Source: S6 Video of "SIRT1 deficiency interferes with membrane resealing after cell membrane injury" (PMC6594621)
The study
The authors ask whether SIRT1, an NAD+-dependent protein deacetylase, has a role at the plasma membrane of muscle cells. They study muscle-specific SIRT1 knockout mice, and they injure the membrane of cultured C2C12 mouse muscle cells with a laser while blocking or knocking down SIRT1.

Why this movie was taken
It shows C2C12 cells treated with 10 µM Ex527, a SIRT1-specific inhibitor; the companion S5 Video shows DMSO-treated cells. The medium contains FM1-43 (green), a membrane-impermeable dye used to follow dye entry after injury. In the assay, a 1 × 1 µm area is irradiated with a 405 nm laser, five times over about 20 s, after about 20 s of pre-injury imaging. Confocal microscope, 100x objective, single panel, about 5 s between frames; the printed clock runs from 0:00:00 to 0:04:44. The white arrow probably marks the injury site, but the paper does not explain it for this movie. The scale bar length is not stated for this movie.

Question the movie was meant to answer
In an Ex527-treated cell, how do FM1-43 fluorescence and the cell edge behave over time after a laser injury?

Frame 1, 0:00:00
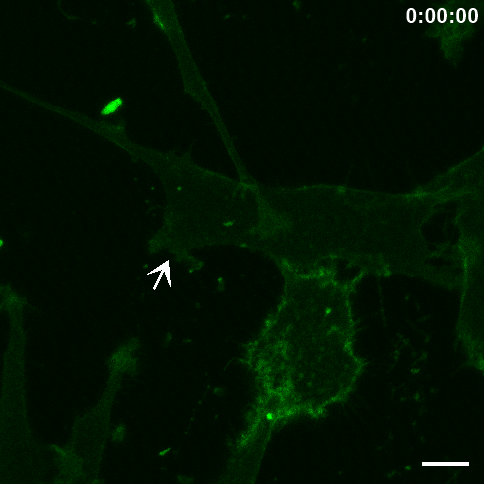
These C2C12 muscle cells are intact and the assay is at its baseline. FM1-43 fluoresces strongly only once it inserts into lipid, and it cannot cross a sealed bilayer, so it stains the outer leaflet and leaves internal membranes dark unless it is taken up by endocytosis. That fits the broad, thinly spread cell beside the arrow: its margin and fine protrusions are faintly outlined, its body is dim and even, and only a few small puncta, probably endosomes or surface-bound material, stand out. The cell below it carries more dye along a ruffled, spiky edge and in patches, more likely from folded membrane or endocytic uptake than from a wound, since its interior is not flooded.

The arrow points to the cell's edge between two short protrusions, presumably where the laser will strike. A tear would let dye reach the abundant internal membranes, so brightness would rise for as long as the hole stays open. In muscle cells generally, inflowing Ca2+ recruits dysferlin, annexins, MG53 and vesicles that patch the hole, often within a minute or so. Ex527 blocks SIRT1's deacetylase activity, so the experiment asks whether sealing needs it. Nothing yet shows an effect of the drug; judging that requires the DMSO companion movie.

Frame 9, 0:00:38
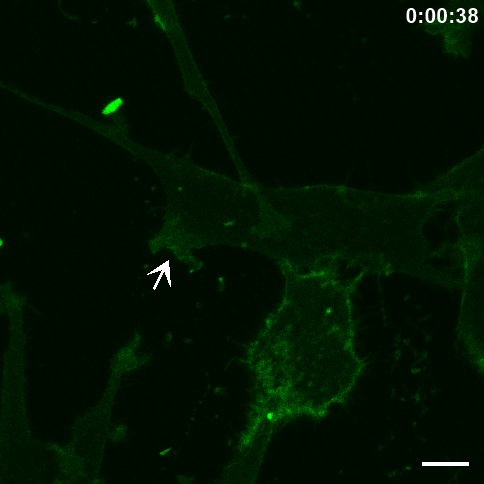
The membrane behind the arrow has probably just been breached, and FM1-43 is reaching the lipid inside. The first response is a loss: by 25 s stain falls by roughly a sixth in a patch just inside the margin, and slightly across the rest of the cell, as expected if the 405 nm pulses bleach dye already in the membrane. That patch is the best sign of where the laser struck. At 34 s it becomes brighter than before injury, and by 38 s the rise fills the cytoplasm there and both short protrusions, while deeper parts of the cell and the neighbour stay near or slightly below baseline. A local rise this early, within the expected pulses, fits a small wound: incoming dye would be captured by the nearest internal membranes, probably ER and vesicles, before it could spread far.

Local membrane folding, or vesicles fusing with the surface and exposing fresh lipid to the dye, could add to this signal. The margin has not clearly retracted, so the cortex and adhesions there still seem to hold. Ca2+ should be entering by the same route, though nothing here reports it. It is too early to judge resealing: what matters is whether the brightening levels off or keeps spreading.

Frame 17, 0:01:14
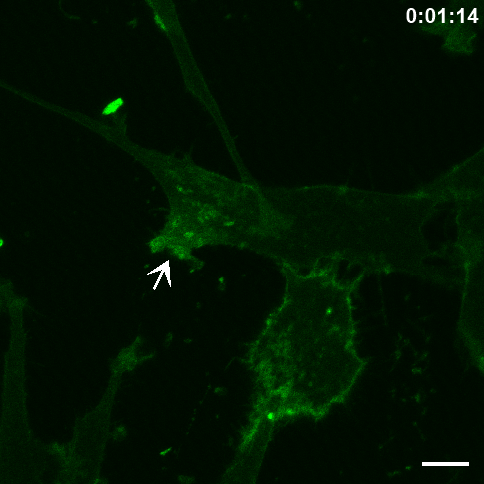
The wound has probably not sealed: FM1-43 keeps entering this Ex527-treated cell and moving inward from the injured edge. Brightness first builds at the two protrusions, then from about 54 s reaches patches deeper in the cytoplasm, and by 1:14 extends to the cell's opposite margin. The neighbour below barely changes, so this is not a general rise in dye or focus. The outward-to-inward order supports the earlier reading of a breach over local folding alone.

The advance takes tens of seconds, probably because internal membranes capture dye as it passes. The patches are likely ER, vesicles or other organelles, though Ca2+-triggered endocytosis could add some. The broad region beyond the crossing process stays dim; either dye has not reached it or it is a separate cell.

Brightening continues well past the expected end of the pulses, although redistribution of dye already inside could contribute. The edge shows only slight remodelling, with no clear collapse.

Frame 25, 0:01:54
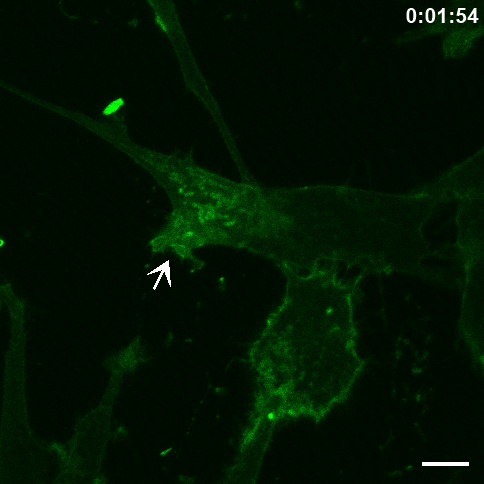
FM1-43 is still building up on membranes inside the injured cell, now mainly deep in its body rather than at the protrusions. Short, curved and clumped organelles there brighten gradually and stand out more sharply by 1:54, with a weaker haze around them. They could be ER, mitochondria or endosomal and lysosomal membranes; the dye cannot tell these apart.

Meanwhile the two protrusions at the arrow lose some of their filled brightness and show thin, folded outlines instead. Dye may be moving inward, the protrusions may be thinning or leaving the focal plane, or entry may be slowing. The continued rise inside therefore fits an open or leaky wound but does not prove one, so the earlier "probably not sealed" should be held more loosely.

The stain reaches the flared foot of the thin process that already crossed this cell before injury. That process does not brighten along its length, so it probably belongs to another cell and its outline need not bound the wounded one. The nearest part of the broad region beyond has begun to brighten slowly, and its outer margin runs on from the wounded cell's, so the two are probably one cell, although the far part is still near baseline. The concave margin beside the arrow has drawn in slightly without collapsing, so its adhesions and cortex probably still hold.

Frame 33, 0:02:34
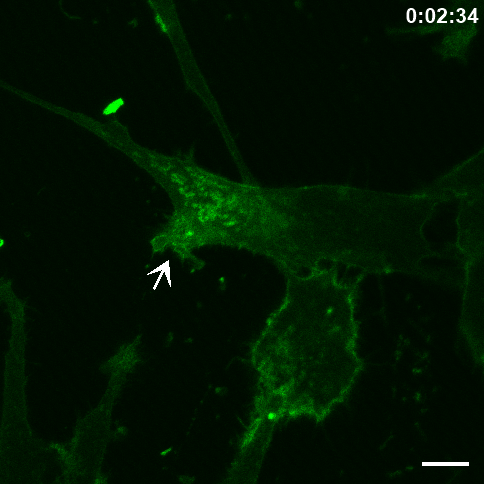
FM1-43 keeps loading organelles in the injured cell, now farther from the wound. Over these 40 s the short, curved bodies deep in the cell brighten modestly and gain contrast, and similar ones become visible toward the base of the long process. Most hold roughly the same place as they brighten, so the dye is probably staining existing organelles rather than arriving in newly formed endocytic vesicles. Their rod-like shapes would suit mitochondria, whose potential could draw in this cationic dye, but ER fragments remain possible.

The protrusions at the arrow keep thin, stained outlines around a dimmer interior, and the margin barely moves further and does not collapse. Two minutes after injury, signal is still rising without a clear plateau. This fits a persistent leak, though transfer of dye already inside could contribute. The uninjured neighbour stays much the same, so the rise remains specific to the wounded cell. The haze now grades into the broad region without a boundary, and even the far part of that region starts to brighten, which supports its being the same cell.

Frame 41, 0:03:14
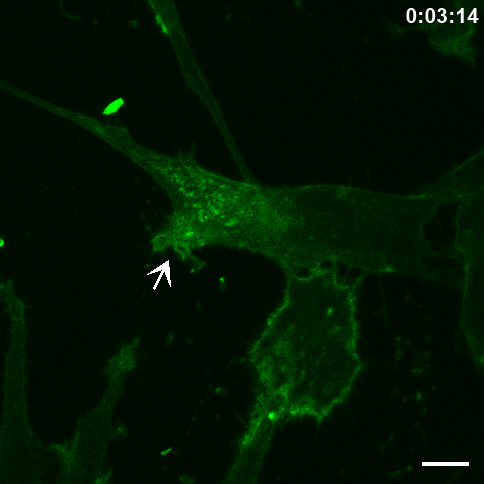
The wounded cell's stained organelles now look broken up rather than simply brighter. At 2:34 many were curved, clumped bodies; by 3:14 the same region holds smaller, more separate dots and short rods, a change that builds gradually over the interval. If they are mitochondria, sustained Ca2+ entry could be making them divide or swell and round up; if they are ER, it could be vesiculating. Neither Ca2+ nor organelle identity is reported here, and a small focus shift may contribute, since fine filopodia near the substrate become clearer around both cells.

FM1-43 haze also spreads farther into the broad region with no sharp boundary, as expected if dye is moving through one continuous cell. The brightest organelles no longer gain signal and the centre of the body even dims slightly, so local uptake has reached a plateau while dye spreads onward. The cell as a whole still gains dye, but more slowly than before. That could mean slower entry or filling membranes, and does not establish resealing. The protrusions at the arrow remodel slightly, but the margin still holds.

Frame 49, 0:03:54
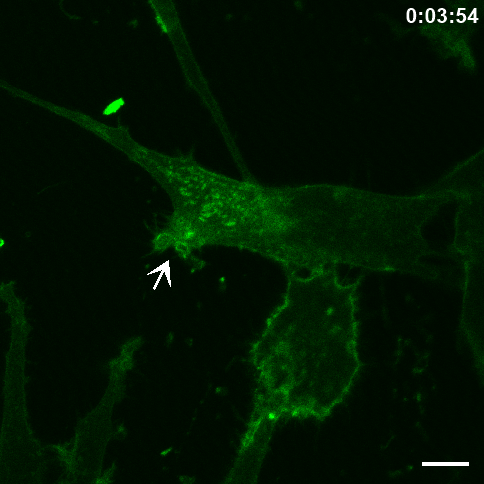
The injured edge is rounding up locally while FM1-43 keeps spreading to the cell's far parts, although its most heavily stained centre has levelled off. The two protrusions at the arrow, loosely folded at 3:14, gradually become compact, ring-like profiles with stained rims and dimmer centres, and a bright patch persists just inside them. These could be small blebs, where cortex has detached from membrane, or curled ruffles closing on themselves; one optical section cannot separate the two. Either would be local remodelling, since the rest of the margin stays attached.

Deeper in, the organelles remain separate rods and dots, and some near the middle of the stained region now look plumper or curved into partial rings. That fits swelling or rounding more than continued fragmentation, though organelle movement and focus contribute. Their brightness hardly changes, so the membranes there may be near saturation. The far side of the body and the whole broad region go on brightening, and the cell as a whole gains dye about as fast as in the previous 40 s, while the neighbour hardly changes. Dye therefore still finds unstained membrane more than three minutes after injury, either through a slow leak or by redistribution; late resealing remains possible but unproven.

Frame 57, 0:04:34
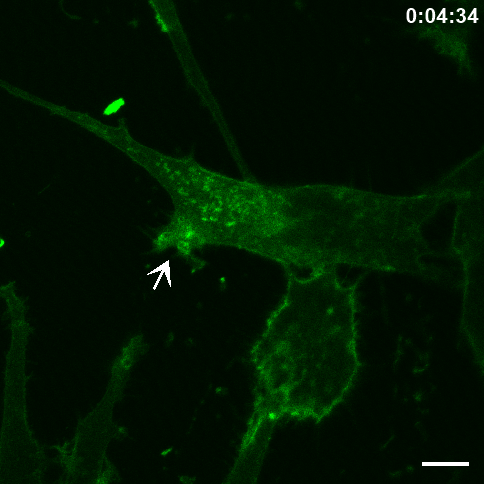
The wounded edge is condensing while FM1-43 goes on loading the cell slowly. The left ring at the arrow gradually loses its open centre and becomes a compact, irregular clump, while the right one shrinks and fills but keeps a partial ring. Expanding blebs would have kept growing, so retracting blebs or crumpling ruffles now fit better. Either could involve actomyosin contraction, and the more concentrated FM1-43 there may simply be folded membrane rather than new entry. The margin around it remains attached.

Deeper in, many organelles now appear as rounder dots or small clusters, and the plump partial rings seen at 3:54 are less distinct. This is compatible with continued rounding or fragmentation, though movement through the optical section could also produce it, so my emphasis on swelling was too strong.

The centre of the body stays at its plateau, but the broad region and the cytoplasm just inside the wound keep brightening at a steady pace, while the neighbour is unchanged. A dim oval bordered by brighter stain now shows in the broad region next to the organelle-rich zone, possibly the nucleus. About four minutes after injury the cell as a whole has not levelled off, which argues against complete sealing, although dye already inside could still be binding fresh membrane. Whether Ex527 caused the prolonged loading needs the DMSO comparison.

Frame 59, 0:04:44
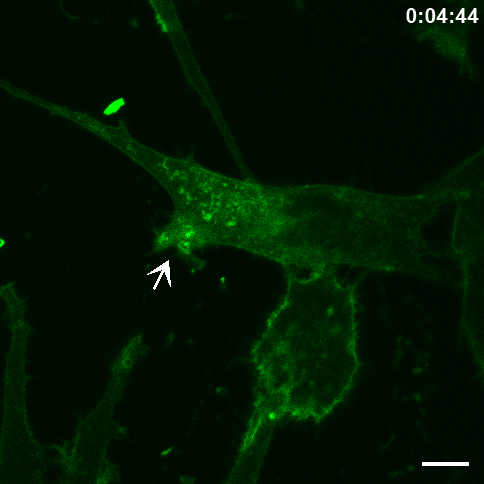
The wounded cell ends the recording heavily loaded with FM1-43 but still attached; these 10 s add little dye, in line with the slow rise before them. The organelles deep in its body, which formed dotted clusters through 4:39, appear at 4:44 as more elongated, curved rods and short threads, with several dots gone from the middle. A change this quick is more likely organelles moving or tilting through the optical section, or a slight focus shift, than true fusion. It shows how far one section can mislead about shape, so fragmentation or rounding remains possible but unproven.

At the arrow, the protrusions stay compact and brightly stained, probably as folded membrane, and the surrounding margin holds.

Overall, dye entered just inside the injured edge and spread through the whole cell. The rise slowed after about 2:34 to roughly a third of its fastest pace, but never levelled off. In other muscle cell laser assays a plateau in dye increase is taken as repair and unabated increase as failure [PMC7432481], so this fits delayed or incomplete sealing. Dye already inside and still binding membrane could shape the late curve, and this movie alone cannot attribute it to SIRT1 inhibition.

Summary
An intact plasma membrane keeps FM1-43 in its outer leaflet; a tear lets it reach internal membranes, where it fluoresces, until Ca2+-triggered repair (known from other work, not reported here) closes the hole. In the Ex527-treated cell, stain just inside the arrow first dipped at 0:25, probably bleached by the laser, then exceeded baseline from 0:34. By 0:38 both protrusions were brighter, and by 1:14 dye had reached the opposite margin. From 1:14 to about 2:34, short, curved organelles, possibly mitochondria or ER, loaded strongly deep in the cell. This centre then levelled off, but dye kept spreading through the long process and the broad region, so the cell as a whole gained dye to the end. The two protrusions formed ring-like profiles by 3:54, then condensed into bright clumps by 4:44. The neighbour below showed no comparable interior rise, so the loading was specific to the wounded cell. The organelles looked smaller and more separate during most of 3:14 to 4:39, but rods and threads reappear in the last frame, so fragmentation is unproven.

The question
FM1-43 fluorescence rises first just inside the injured edge (0:34), spreads through the cell, and climbs fastest until about 2:34. It then slows to about a third of that pace without levelling off; by 4:44 the whole cell stands about 2.6 times above its starting signal. The edge stays attached and never collapses, but its protrusions fold, round up and condense, and the concave margin beside them draws slightly inward by 2:34. Prolonged loading fits delayed or incomplete sealing, although redistribution of dye already inside could contribute. In the companion DMSO movie the cell reaches only about 1.3 times its starting signal and is flat from about 3:35. That contrast is in the direction expected if SIRT1 activity helps sealing, but one cell per condition, with different shapes and possibly different wound sizes, cannot establish a SIRT1 effect.

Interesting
1. The protrusions become rings by 3:54 and compact clumps by 4:44. The cell may be retracting blebs or crumpling ruffles, perhaps by actomyosin contraction around the wound. The shape change is clear, its cause uncertain. Imaging F-actin and a membrane marker in z-stacks, with and without blebbistatin, would test this.

2. Dye loads discrete organelles near the wound but enters the broad region later and more diffusely, roughly doubling even its far part between 2:34 and 4:44. The region shares a continuous margin with the wounded cell and is probably part of it; the outline between them belongs to another cell's process lying across. A dim oval beside the organelle-rich zone may be the nucleus, slowing or redirecting the spread. Nuclear and mitochondrial or ER dyes, plus a cytosolic tracer, would test this.

3. The unwounded neighbour's spiky edge becomes smoother, and gaps where it meets the wounded cell become rounder. One gap is already present at 0:00, and others become distinct between about 1:14 and 2:34. The neighbour may be responding to tension or signals from the wound, but spontaneous motility, illumination or focus could explain this. Confidence is low. Unwounded, equally imaged pairs and Ca2+ imaging would test it.

